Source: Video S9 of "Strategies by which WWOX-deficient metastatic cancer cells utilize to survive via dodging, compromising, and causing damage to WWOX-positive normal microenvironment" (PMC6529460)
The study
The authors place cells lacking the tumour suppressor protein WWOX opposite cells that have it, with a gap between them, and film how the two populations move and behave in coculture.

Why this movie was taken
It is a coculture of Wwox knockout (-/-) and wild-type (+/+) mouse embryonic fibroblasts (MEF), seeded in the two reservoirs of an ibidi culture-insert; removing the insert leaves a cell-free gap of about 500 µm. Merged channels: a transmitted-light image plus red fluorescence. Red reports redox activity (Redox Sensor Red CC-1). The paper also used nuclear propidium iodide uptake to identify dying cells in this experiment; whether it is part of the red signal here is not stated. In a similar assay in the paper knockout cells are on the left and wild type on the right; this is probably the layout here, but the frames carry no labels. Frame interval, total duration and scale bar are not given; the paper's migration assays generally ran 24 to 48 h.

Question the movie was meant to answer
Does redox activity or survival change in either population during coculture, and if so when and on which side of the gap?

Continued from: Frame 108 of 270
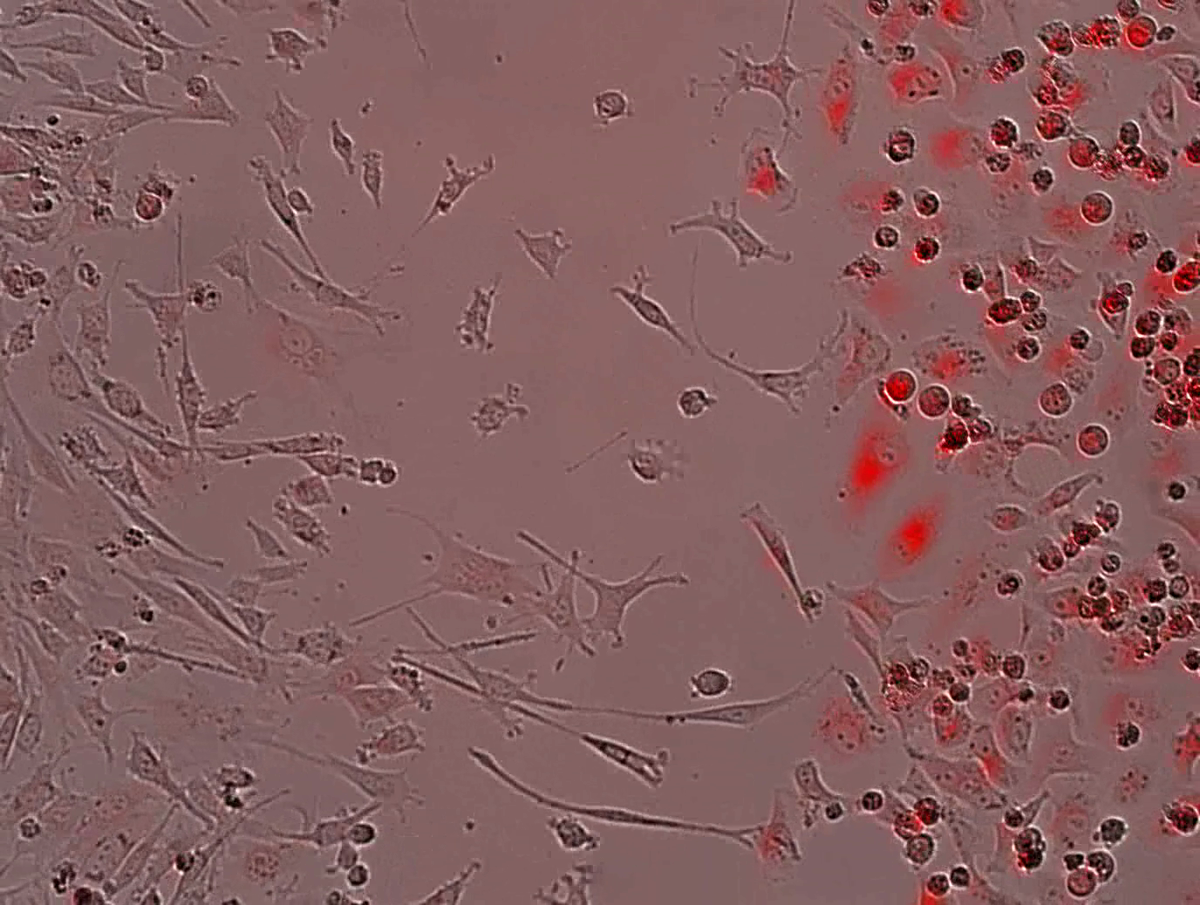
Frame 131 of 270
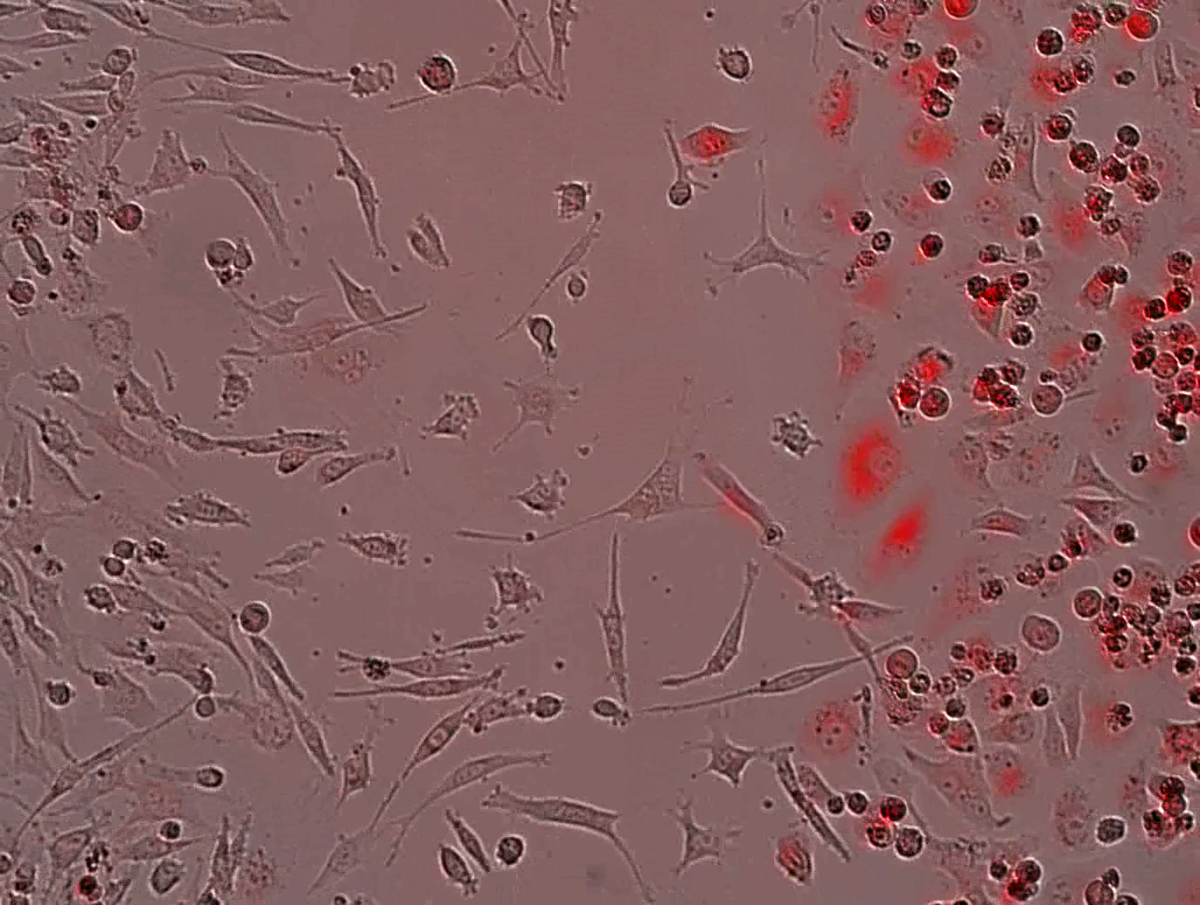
Wild-type cells that have rounded up now reveal opposite fates. One smooth, weakly labelled round cell splits into two similar smaller cells that flatten onto the dish, so it was dividing. A similar round cell stays undivided, then becomes granular and blebbed. The large, strongly labelled cell at the front, round for many frames, also blebs and becomes granular, probably by apoptosis, perhaps after failed mitosis or lost adhesion. Beside it, a spread, granular, labelled cell contracts. Yet the two brightest edge cells remain spread, so redox signal alone does not predict death.

Knockout migrants increasingly populate the gap and stay mostly dim, even beside labelled wild-type migrants that have crawled into it. One branched cell retreats from the front, while another knockout cell keeps its contact. A spiky, dim cell crawls across a labelled spindle, which stays spread beneath it. Next to the tip of a long knockout spindle, a spread, weakly labelled wild-type cell contracts over about four frames into a smooth sphere and stays round. Entry into mitosis is likely, since cells round in the same way far from any knockout cell; rounding caused by contact is also possible.

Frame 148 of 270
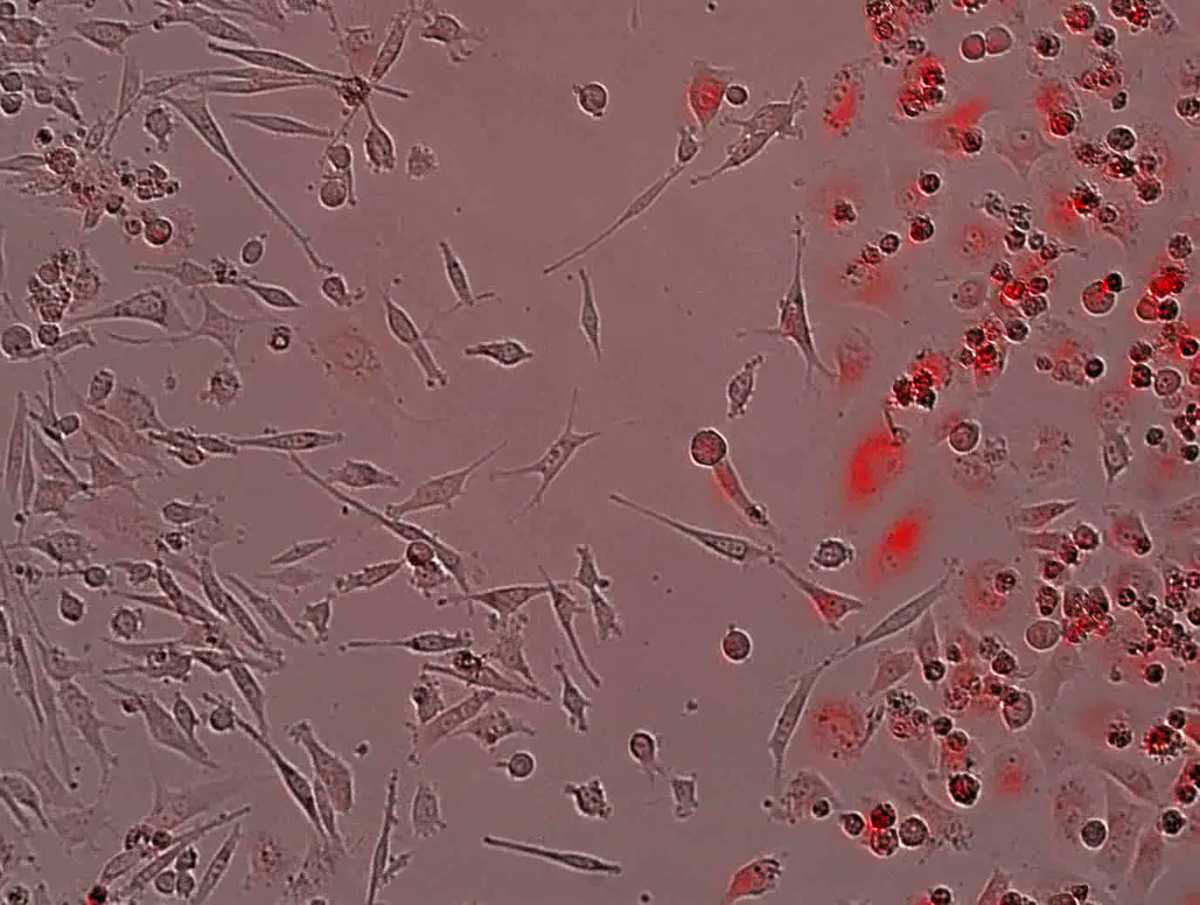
Knockout fibroblasts keep migrating past the wild-type edge instead of stopping at contact. One dim spindle slides along the front and in among the labelled cells, and others meet the labelled wild-type migrants without visibly brightening, so neither contact nor shared medium quickly transfers the oxidised state. The wild-type cell that had rounded beside a knockout spindle's tip splits in two near frame 132, and both daughters flatten within about five frames, so contact did not injure it.

Wild-type cells continue to die by more than one route. A spread, labelled cell rounds and then becomes covered in blebs, resembling apoptosis. A dim cell contracts abruptly, within about two frames, and turns dark and granular, gaining signal only afterwards, perhaps from late oxidation or propidium iodide entry. Another wild-type cell rounds smoothly and becomes two similar round bodies, probably dividing.

Knockout cells also die: a faintly labelled cell, round for many frames, finally blebs and darkens. Even so, the two brightest wild-type cells remain spread.

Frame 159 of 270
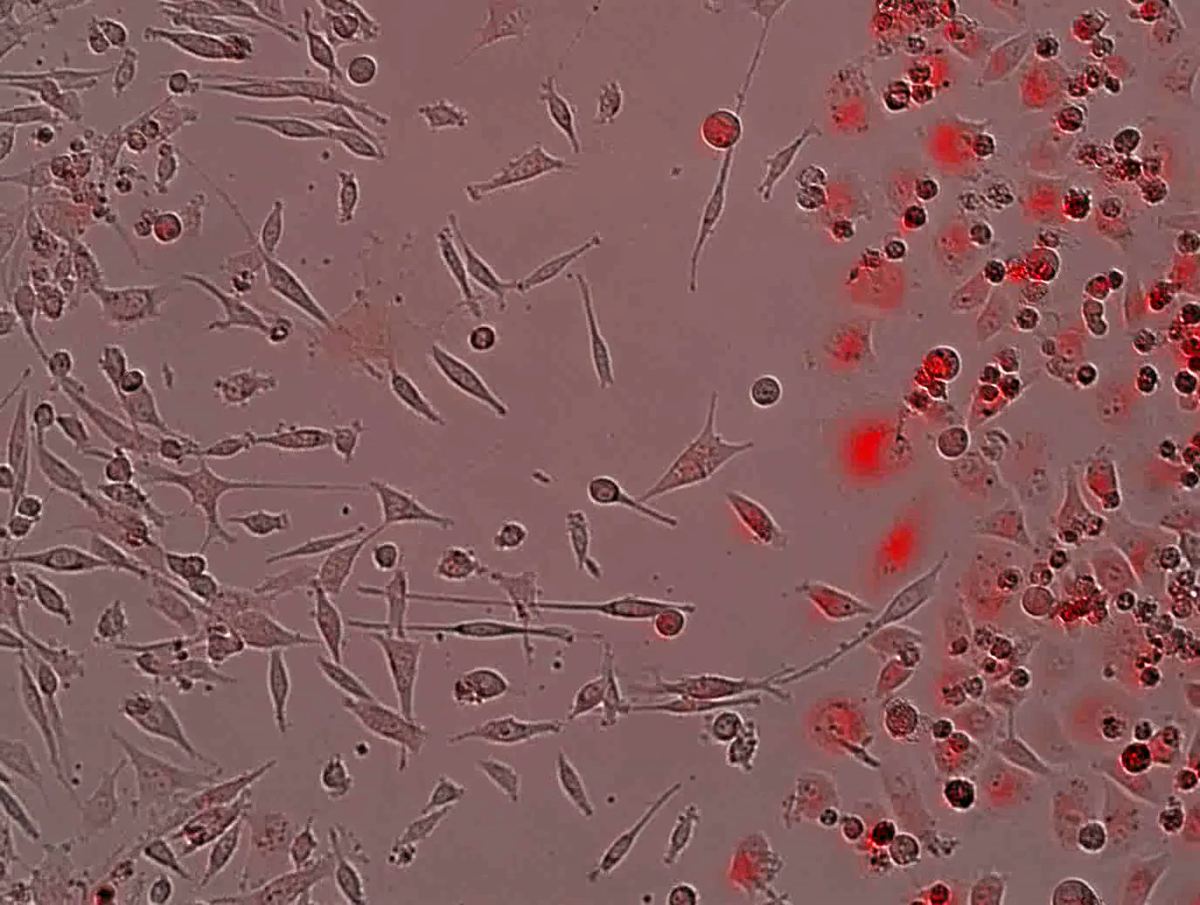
Knockout migrants keep dividing as well as crawling, so the gap fills by proliferation too. At least two dim round cells in the gap each split within a frame into a pair of similar bodies, which flatten into separate crawling cells over the next several frames. Beside the wild-type front, a dim, probably knockout cell pulls in its processes, rounds for a few frames and splits in two, so proximity to oxidised cells does not block mitosis. In a similar assay, WWOX-deficient cells were reported to divide mostly when close to WWOX-positive ones (PMC8211909). Another dim spindle there retracts and rounds, with its fate still open.

Among labelled cells in the gap, one that had stayed round re-spreads into a branched cell without visible division, and its signal looks weaker once flat. Rounding probably concentrates dye along the light path, so bright round cells may overstate oxidation. A spread, labelled migrant does the reverse, rounding smoothly and staying bright and undivided.

In the wild-type layer, a large round body with bright granular contents appears within a blebbed cluster, perhaps a swelling, dying cell. The front hardly advances, and the two brightest cells persist.

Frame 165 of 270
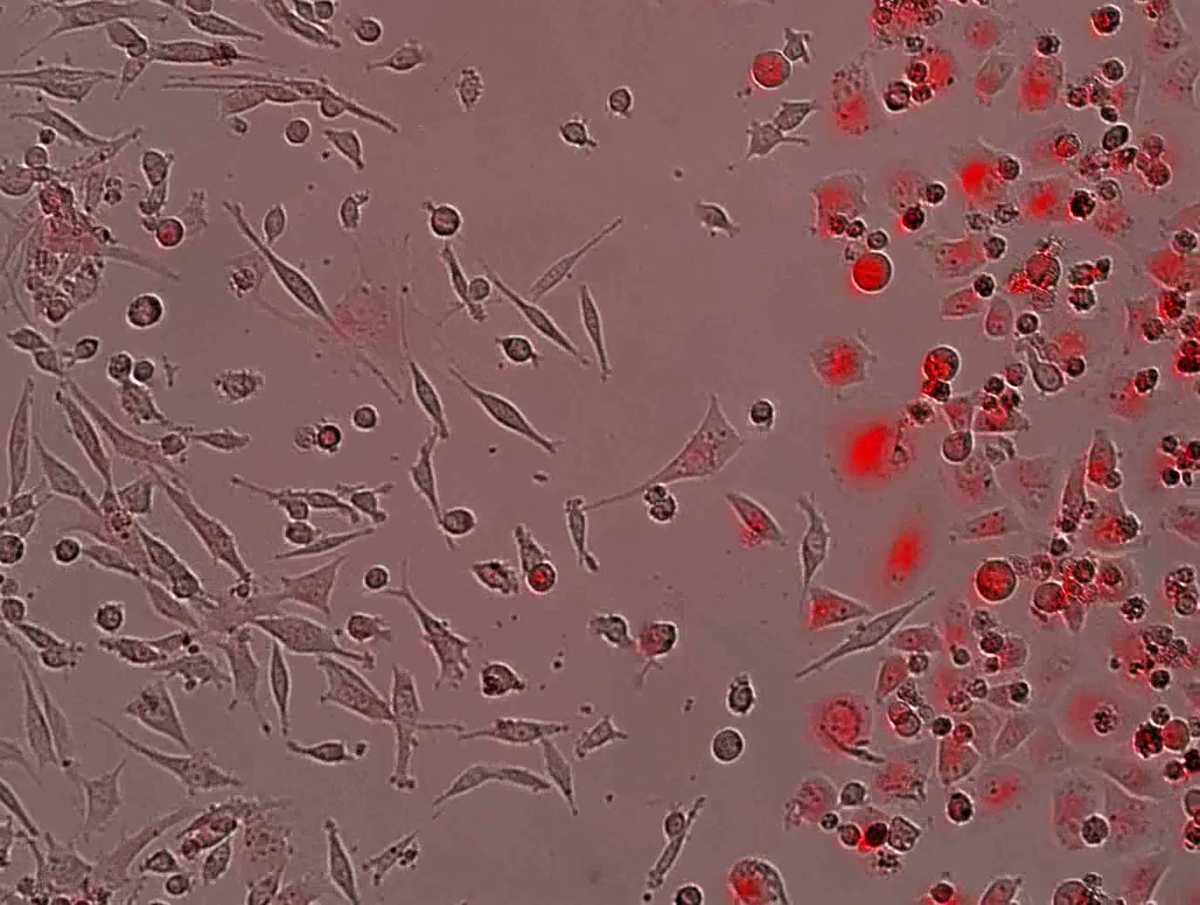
Two more spread, labelled wild-type cells near the front lose their spread shape and round smoothly. One contracts within about two frames and then stays round and undivided. Its diffuse signal becomes a compact bright body as it contracts, supporting the idea that rounding concentrates dye, so the brightening need not mean new oxidation. Mitotic entry and failing adhesion both remain possible.

Dim cells, probably knockout, also show both survival and death near this front. The pair beside it re-spreads into two crawling cells, so that division probably yielded viable daughters. A nearby dim round cell becomes lobed, then compact and granular without gaining redox signal, resembling apoptosis. Another dim cell crawls through the labelled layer, rounding partly and elongating again; if it is knockout, invasion now extends beyond the edge.

In the gap, a small labelled round cell shifts back toward the knockout side beside a retracting spindle, perhaps dragged by adhesion. The two brightest wild-type cells stay spread.

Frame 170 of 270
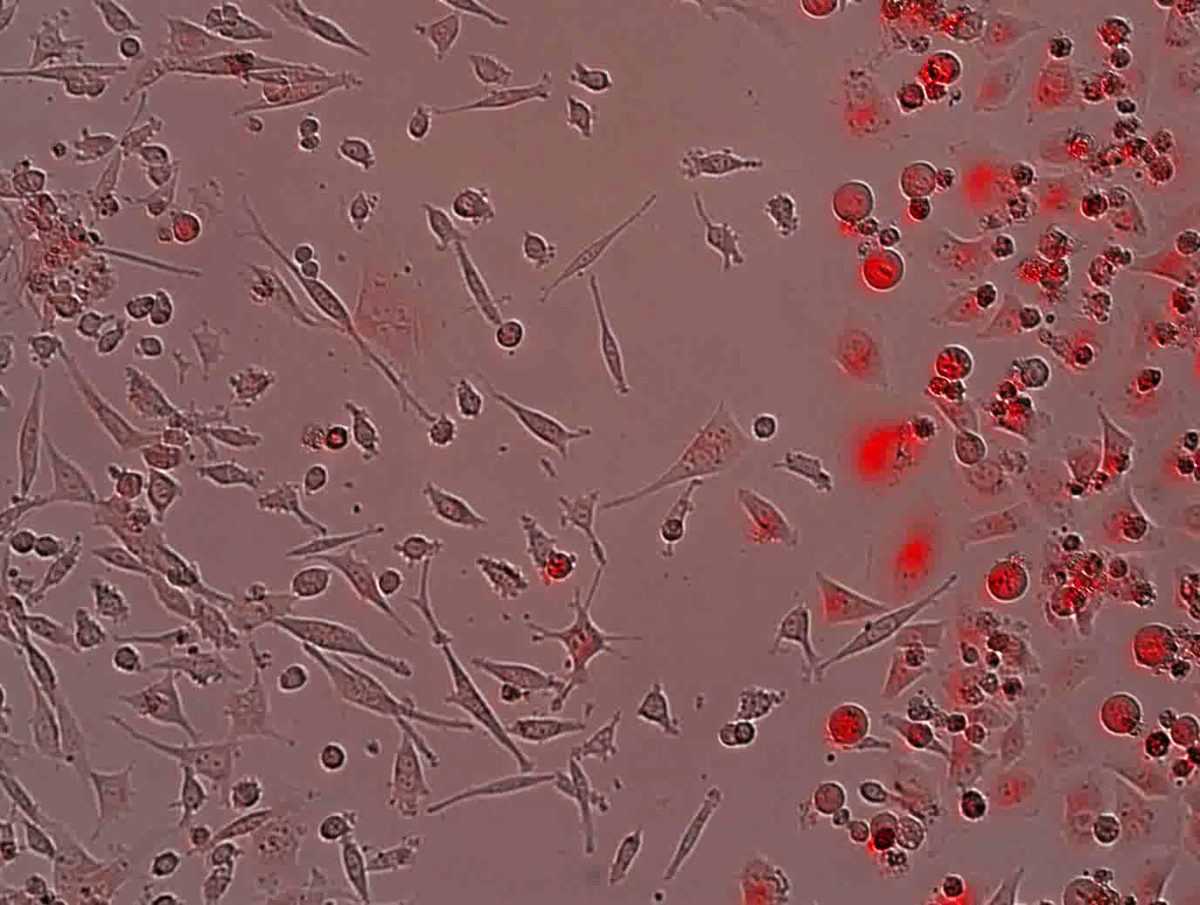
Wild-type cells near the front now round up in a cluster of events: at least five spread, labelled cells become smooth spheres, each within about one to two frames. Their signal becomes compact as they contract, again fitting dye concentration more than sudden oxidation. None visibly divides or blebs yet. One already rounded, strongly labelled cell develops a straight band across its middle, possibly chromosomes aligned at metaphase displacing the cytoplasmic dye, so at least some of this rounding may be mitotic. Shared stress or failing adhesion could also round neighbours together. A dim cell deeper in the layer withdraws its tail, rounds and darkens.

In the gap, a small labelled cell spreads, rounds again and then becomes star-shaped with weaker signal, so rounding there is reversible. Dim knockout migrants keep stretching and contracting rapidly, and remain largely dim beside the front. The two brightest wild-type cells stay spread.

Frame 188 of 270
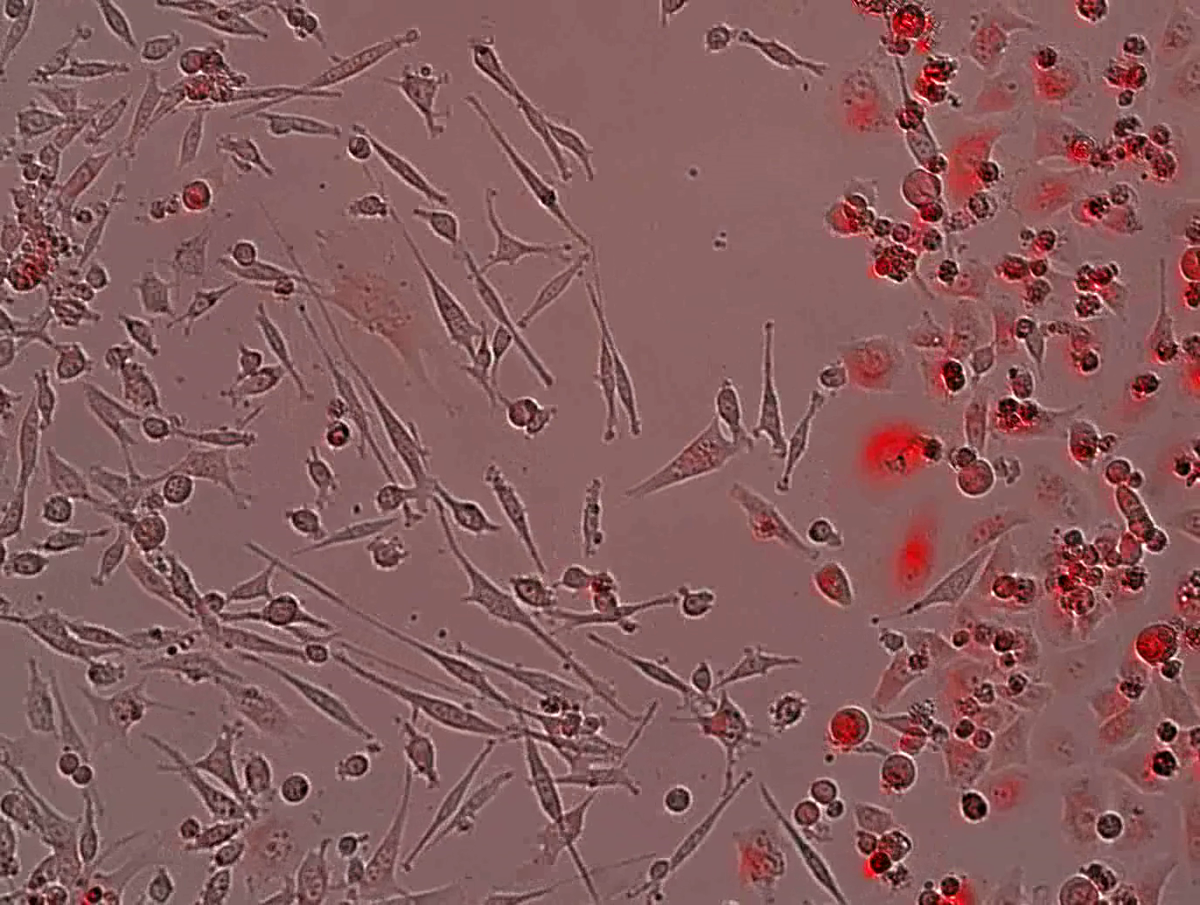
Rounded wild-type cells now resolve, and some prove to have been dividing. Two labelled cells near the front, round for roughly fourteen and eighteen frames, each break abruptly near frame 183 into two or three smooth bodies. Within a few frames the bodies begin to flatten, in one cell into two spread, labelled patches, leaving dark granular remains on top. Late, perhaps uneven division fits better than death. The cell with the straight band instead bursts within a single frame, near 179, into a blebbed, granular cluster and has not recovered by the end of this interval, fitting death after a stalled mitosis. Another long-rounded, strongly labelled cell separates into several bodies, outcome unclear. A dim round cell in the same layer becomes two similar bodies, probably dividing, and some rounded neighbours remain intact. The two brightest edge cells are still spread.

The knockout population keeps gaining ground: cells now cover about half of the gap, up from two fifths. Longer, more numerous spindles lie roughly parallel, probably guiding one another by contact, and several dim ones crowd close to the wild-type edge without brightening. Beside the front, a small labelled cell contracts into an ovoid body, fate open. The gap is thus being filled mainly from the knockout side while the wild-type front hardly moves.

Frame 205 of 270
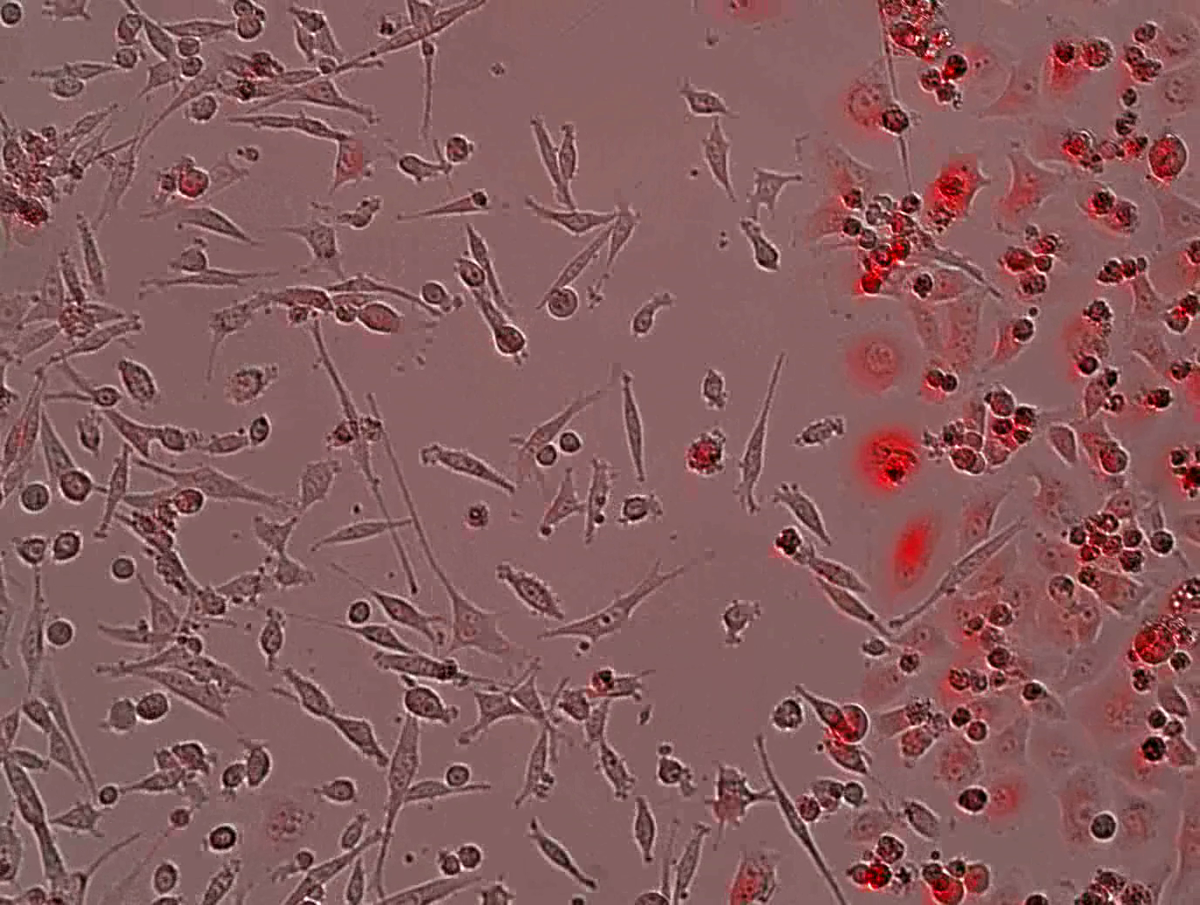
A labelled migrant divides in the gap while long-rounded wild-type cells either divide or break up. The labelled ovoid cell beside the front rounds, splits into two equal bodies and flattens into two spindles that keep the signal, again showing that oxidised cells can make viable daughters. In the wild-type layer, a large, weakly labelled cell that was already round at the start of this interval separates within a frame, near 199, into two briefly spiky bodies, and both flatten into slender cells by 205, so it too was dividing. Another, also long round, becomes lobed and then breaks into several small bodies; death or a faulty division both fit. A strongly labelled one deeper in the layer is still rounded and undivided.

Two labelled spread cells in the gap, of uncertain origin, also contract into dark, granular, brighter bodies, probably dying. A broad, faintly labelled cell near the knockout side becomes ovoid and brighter, again fitting dye concentration.

The parallel knockout array largely breaks up into shorter, scattered cells, so contact guidance was at most temporary. They remain mostly dim, while the two brightest wild-type cells persist, one now overlain by dark, granular material.

